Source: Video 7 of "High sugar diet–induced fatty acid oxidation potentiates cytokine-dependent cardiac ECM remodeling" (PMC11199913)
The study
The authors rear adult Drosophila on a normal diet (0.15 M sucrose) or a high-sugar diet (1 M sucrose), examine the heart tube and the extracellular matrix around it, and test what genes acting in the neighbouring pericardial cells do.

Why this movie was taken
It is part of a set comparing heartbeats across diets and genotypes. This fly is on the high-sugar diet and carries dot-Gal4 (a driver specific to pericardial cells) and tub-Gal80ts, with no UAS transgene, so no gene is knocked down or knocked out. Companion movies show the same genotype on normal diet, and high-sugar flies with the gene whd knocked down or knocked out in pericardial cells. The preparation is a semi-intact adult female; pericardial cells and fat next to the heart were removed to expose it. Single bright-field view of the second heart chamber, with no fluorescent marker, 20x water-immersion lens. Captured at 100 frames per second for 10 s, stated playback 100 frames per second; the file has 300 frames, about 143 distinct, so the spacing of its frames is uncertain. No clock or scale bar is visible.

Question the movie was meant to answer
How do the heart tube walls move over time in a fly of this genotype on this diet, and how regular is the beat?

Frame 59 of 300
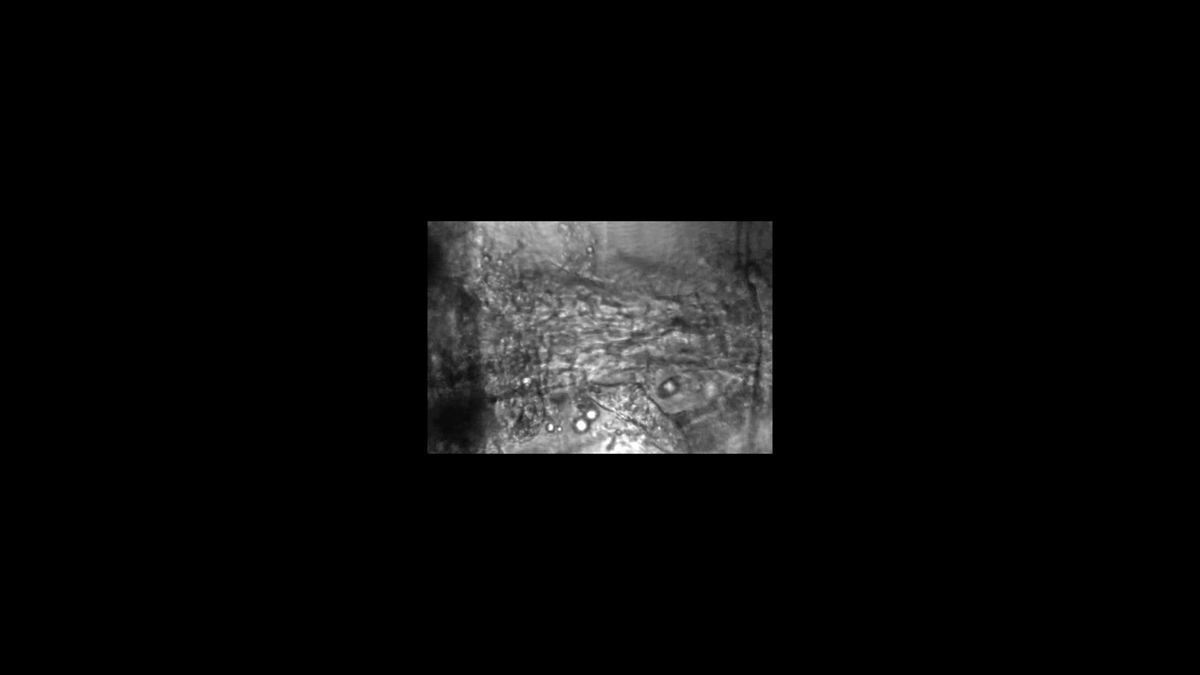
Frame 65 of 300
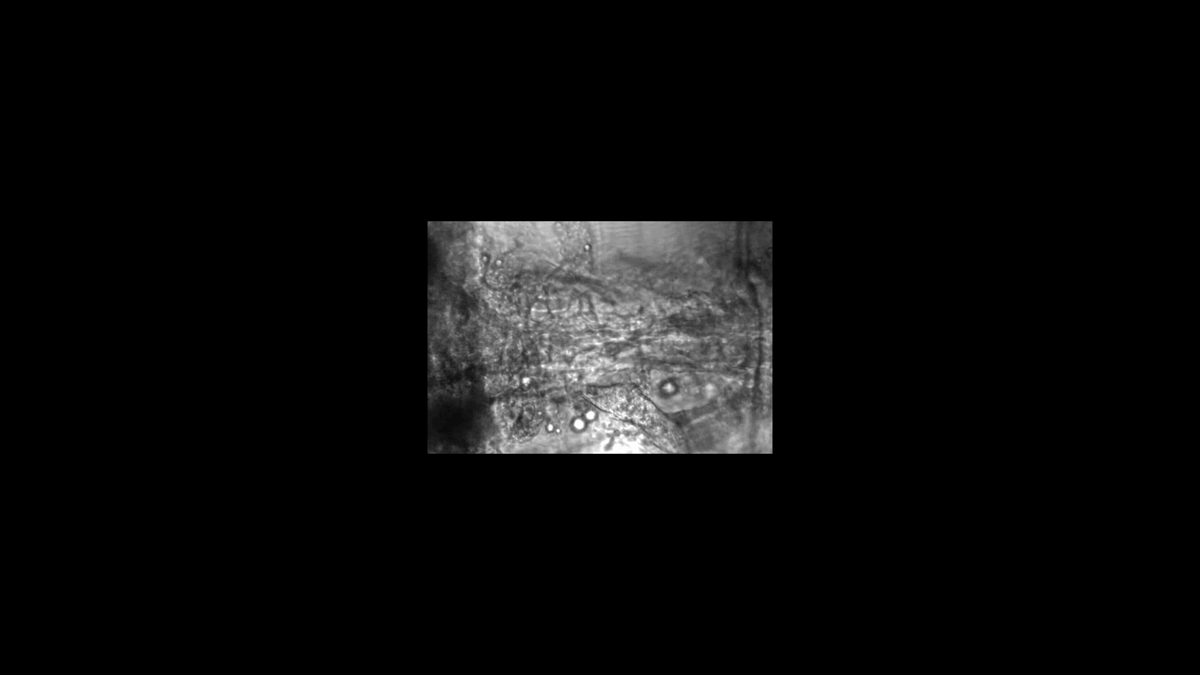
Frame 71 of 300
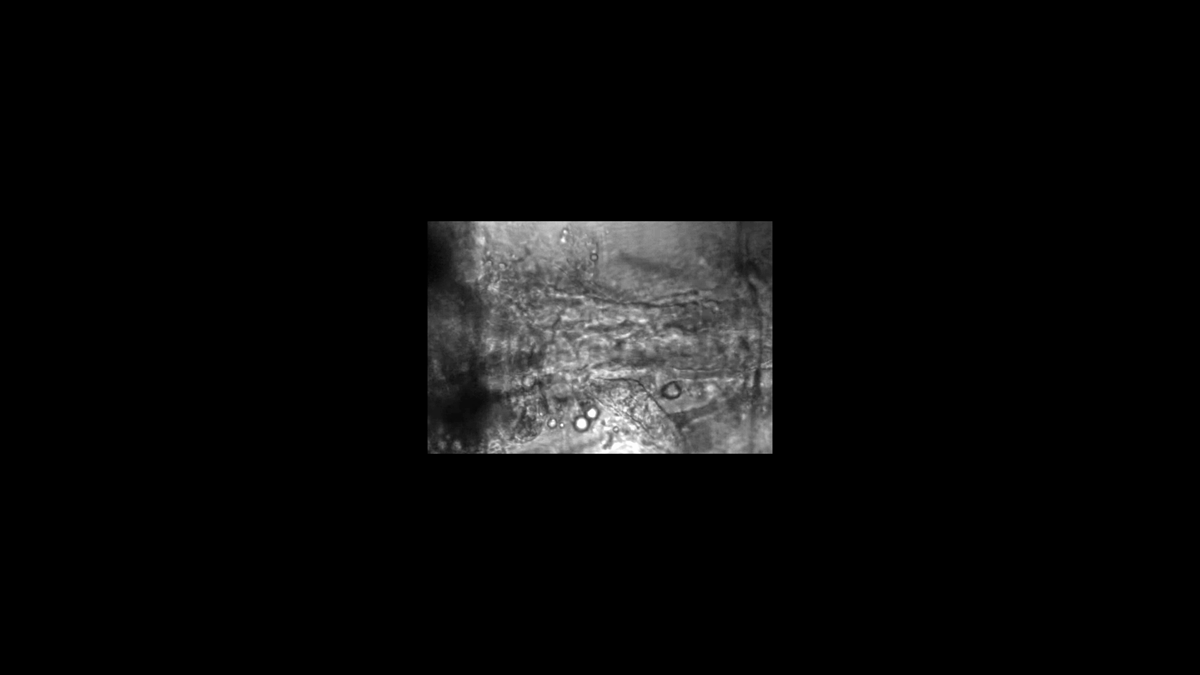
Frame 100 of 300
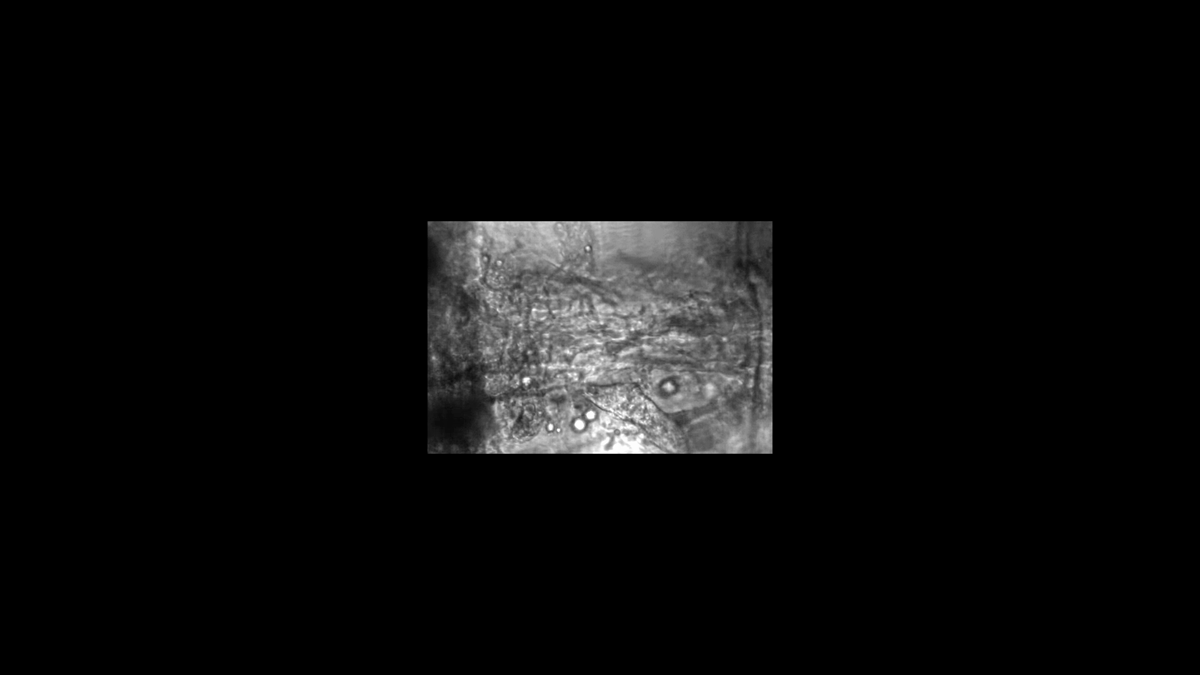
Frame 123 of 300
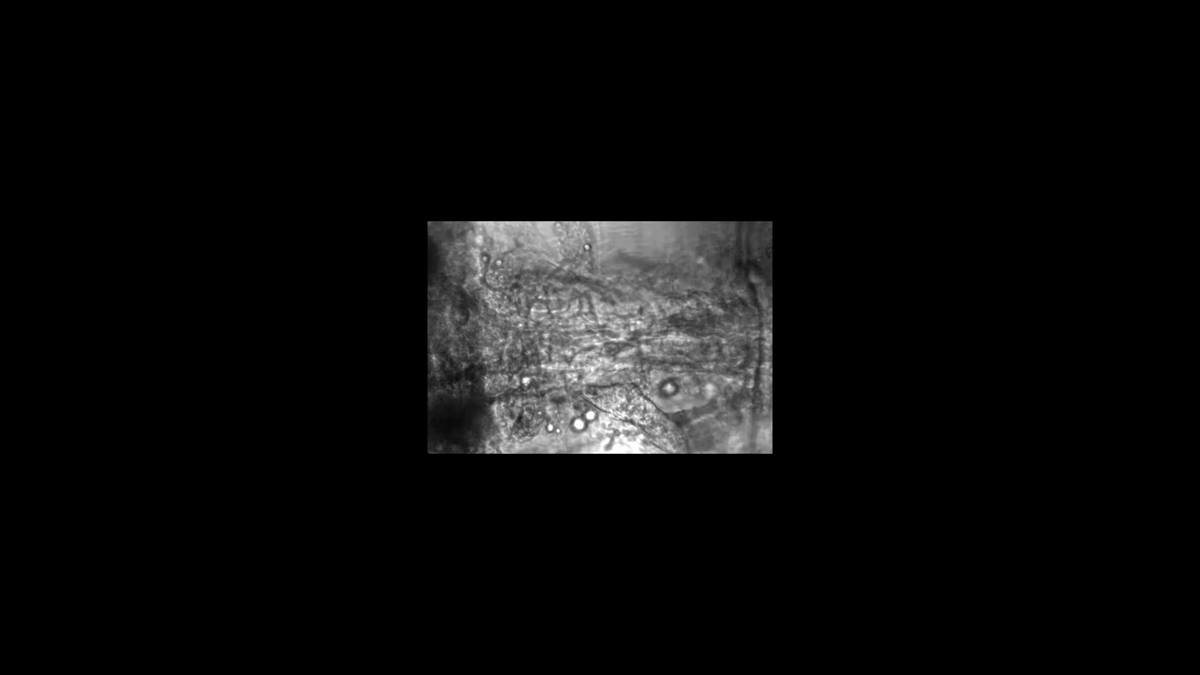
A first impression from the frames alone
The dip in the prolonged beat resembles early systole more than relaxation, and the next beat follows about one ordinary cycle after the second pull. Seen: at frame 93, inside the fifth contraction, the upper wall is still continuous and drawn in. The droplets beside the wedge are about half advanced, and the droplet in the pale body is an open dark ring. That combination closely matches frames 71 and 149, about three frames into ordinary contractions. It does not match relaxing stages such as frames 41 and 75, where the upper wall is broken or blurred. From the second pull near frame 93 to the next onset near 109 is about 16 frames, close to the 17-frame ordinary cycle. In the first beat the same sum (about 14 to 35) gives roughly 21, within the ordinary 16-21 range. Inference: the second pull may be a full extra beat that restarts the pacemaker clock, and not just slow relaxation. The evidence is limited. The upper wall did retreat briefly in the first contraction's dip, and a rest timed from the end of any contraction would give similar intervals.

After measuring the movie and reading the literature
Long heartbeats look like two fused beats
In one fly fed a high-sugar diet, 6 of 14 heart contractions last about twice as long as the others because the wall partly relaxes and then pulls in again with a shape seen at the start of a normal beat, so each may be two beats run together.

What cannot be tested here comes first. There is no voltage or calcium signal, so the movie cannot show two electrical activations, and the shape test below was run in this one fly only.

The fly's heart makes two kinds of contraction. Eight of fourteen last about 6.7 frames with one peak; six last about 12-14 frames, and six of six dip in the middle. The first reader asked whether the fifth beat's dip is early contraction rather than relaxation, and whether the second pull restarts the pacemaker.

For the fifth beat the first answer is yes. Contracting and relaxing walls have different shapes; a test trained on other simple beats was right in 47 of 48 frames in each of three regions, and calls frames 92 and 93 upstroke in all three. The same holds for three of six dips. In the other three the wall relaxes to about half in the ordinary relaxing shape, its first rising frame still looks relaxing or ambiguous, and only then does it take the upstroke shape. All six reach that shape. Passive slow relaxation is unlikely; an active re-contraction is likely.

Whether it is a separate beat is less certain. Another fly of this genotype and diet shows two almost complete pairs and one fused beat. But within this fly deeper dips do not go with longer coupling, as simple fusion would predict. The OreR and whd-knockdown high-sugar flies have many long contractions and only one or two with a dip. In the shallow dips the right side relaxes far more than the left, so part of the effect may be regional. Two normal-diet flies show no dips; with one fly per movie, diet dependence is only suggested.

The reset is not established. The next onset does follow the second upstroke by an ordinary cycle (17.9 against 18.1 frames), but rest timed from the end of contraction fits as well here and in V4 (pooled SD 1.99 against 2.17; 2.01 against 2.02), and better in V8 and V2. Only a clock timed from the first pull fits poorly, in V7 and V4.

The paper's Fig. 7I plots what appears to be this recording, and Figs. 7J and S4C-E summarise it as arrhythmia, longer period and longer systole; the passages read do not describe double contractions. Nearest is the sei/KCNQ work, where bursts of action potentials match wall movements one to one. What is left is a description in high-sugar flies and a caution, untested beyond this fly, that fused beats counted once lengthen period and systole. Recounting the original recordings, with voltage or calcium, would settle it.

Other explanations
1. One long action potential with early-afterdepolarisation humps (about 35%). For: two-peak action potentials in sei mutants, and bursts in sei and KCNQ mutants whose peaks match wall movement 1:1 (PMC5459509); long undipped contractions in V2 and V8; depth-coupling order in V7. Against: 2 nearly complete pairs in V4, and relaxation to about half in 3 of 6 V7 dips.
2. Regional dyssynchrony as the whole account (about 12%). In the three shallow dips the left only falls to 0.83-0.84 while the right falls to 0.51-0.57, and an early-systole shape is just that: left contracted, right not. Against: in the three deep dips both ends fall to 0.46-0.57.
3. Slow or stalled passive relaxation (about 7%). For: first rising frames in the deep dips still look like relaxation. Against: movement reverses, then takes an upstroke shape; 0 of 8 simple beats do this.
4. Splice, repeated frame, stage or focus movement (below 2%). Against: no exact duplicates, metronomic normal-diet movies, and the M-mode in Fig. 7I shows the same broad beats.
Rivals 1 and 2 can coexist with active re-contraction, so these do not sum to 100%.

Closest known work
Nearest, PMC5459509 (opened): two-peak action potentials and bursts in sei and KCNQ mutant fly hearts, attributed to early afterdepolarisations, with peaks matching wall movements 1:1. Same: multi-peak contraction in semi-intact fly hearts. Differs: channel mutants with voltage. Left as new: only the description of such contractions in high-sugar flies without a channel mutation, and the interval after them.
PMC3542070 (opened): 1 M sucrose raises fly arrhythmia index, with fibrillation and asystole enhanced in old HSD flies; double contractions not described in the passages read.
PMC12965717 (opened): arrhythmia on a high-fat diet; passages returned do not describe coupled beats.
Ocorr 2007 (KCNQ, PNAS): cited only, not opened.

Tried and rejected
Post-dip interval as proof of pacemaker reset: rejected, because rest timing fits as well in V7 and V4 and better in V8 and V2. Rank tests in V7: rest p=0.22, dip minimum to next onset against ordinary cycle p=0.44 (n=5 v 8); neither is evidence of equality. Coupling interval as the cause of dip depth in V7: came out in the opposite order. Long contraction as a marker of fusion in other flies: not supported by V2 or V8. Droplet tracking shows the same dips but jumps more than whole-image matching. A full compensatory pause was not fitted. Onset delay along the tube for the second upstroke was not measured, only the order of dip minima.

